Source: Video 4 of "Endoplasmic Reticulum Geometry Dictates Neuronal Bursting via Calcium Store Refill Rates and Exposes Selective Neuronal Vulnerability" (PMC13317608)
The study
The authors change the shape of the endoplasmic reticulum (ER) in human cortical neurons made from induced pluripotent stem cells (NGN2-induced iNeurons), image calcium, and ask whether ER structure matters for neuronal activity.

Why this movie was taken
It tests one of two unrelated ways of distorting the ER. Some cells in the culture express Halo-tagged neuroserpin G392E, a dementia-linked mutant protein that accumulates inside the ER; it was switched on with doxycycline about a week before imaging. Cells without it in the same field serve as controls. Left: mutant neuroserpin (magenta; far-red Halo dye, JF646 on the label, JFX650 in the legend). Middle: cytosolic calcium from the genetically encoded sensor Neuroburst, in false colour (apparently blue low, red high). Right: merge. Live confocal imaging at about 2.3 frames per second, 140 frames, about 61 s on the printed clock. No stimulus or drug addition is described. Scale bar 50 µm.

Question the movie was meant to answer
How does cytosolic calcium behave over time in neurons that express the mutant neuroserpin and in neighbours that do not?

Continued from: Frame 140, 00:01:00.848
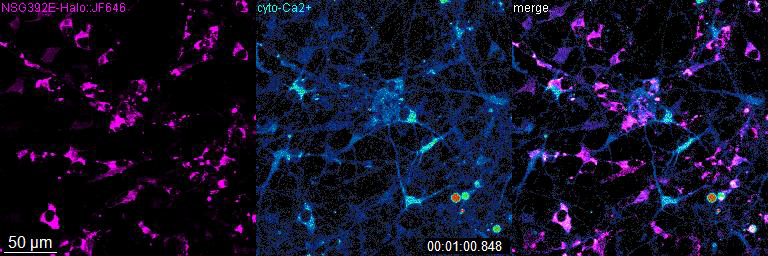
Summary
The cortical iNeurons form a spontaneously active network in which shared firing probably drives calcium entry through voltage-gated channels. Plasma-membrane pumps, exchangers and SERCA then probably remove it, with ER and mitochondria possibly shaping the transients. Recording opened at the end of one burst, as a late cluster soma was still rising, and calcium decayed until about 7–8 s. A second burst began at about 21.5 s: thin neurites and the right-edge neuron lit up first, most somata followed, and the round central neuron peaked near 24 s. Its spindle-shaped neighbour decayed later and flattened by about 30–31 s. The third burst began at about 45.5 s, spread between cells within one 0.4 s step, peaked in somata at about 46.5–49 s and settled by about 55 s. The network was still quiet at 60.8 s. Each time, calcium returned to a similar low level, so removal kept pace with entry. A few neurons, above all the upper-left soma, also rose outside the bursts. Mutant neuroserpin stayed in place as stable deposits, as expected for ER-retained protein.

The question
Largely answered for this field. Neurons without visible mutant neuroserpin carry the bursts (compare 19.7 s with 24.5 s, and 48 s with 60.8 s), while the clearly mutant-laden somata, including the ring-shaped cell, stay flat through both. Mutant protein covers about a third of the brighter cell area but only about 3% of the area that responds, mostly where it borders an active cell. The upper-left and elongated left-edge neurons are not exceptions: the deposits touching them lie in or beside other cells and stay flat. Low sensor level is an unlikely explanation, because at moderate to high resting Neuroburst signal most mutant-free area responds and only about a tenth of mutant-positive area does. Some mutant-free somata are silent too, so silence is not specific. The companion recording with RTN3a, the unrelated ER distortion, shows the same pattern: dim RTN3a-rich cells in a bursting field. ER involvement is plausible, since another companion recording shows synchronous bursts stopping when SERCA is blocked with CPA. This movie alone cannot separate ER distortion from lost input or poor health; wild-type neuroserpin at equal levels and direct stimulation of mutant-laden cells would.

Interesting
Isolated thin neurites reach half-rise about 0.5 s before most somata and half-fall about 1–2 s before them, in both complete bursts. High surface-to-volume ratio could explain this, and calcium also rises faster in dendrites than somata in cultured hippocampal neurons (PMC9795003); many may instead be axons firing ahead of the somata recorded. The right-edge neuron's soma is as early as the neurites, so firing order matters too. I am fairly sure of the order, less of the cause. Faster imaging with voltage recording and marked axons would test it.

The upper-left soma rises without the network from about 12 s and again at about 34–40 s, and leads the third burst by over a second. The right-edge neuron creeps up before both bursts, and the small cluster soma has a transient of its own near 44 s. They may fire alone or release ER calcium. I am confident of the upper-left and cluster rises, less of the faint right-edge ones, and not of the source. Tetrodotoxin and synaptic blockers should stop spike- or synapse-driven rises; blocking IP3 or ryanodine receptors would test release.

Burst onsets are about 24 s apart and recruit many of the same neurons, though the round neuron's second rise was only about half its first. Companion recordings of unmodified iNeurons and of sparse RTN3a cultures burst every 18–19 s. One interval here cannot show a slower rhythm. Longer recordings, and varying the fraction of mutant cells, would test whether silent cells slow the network.

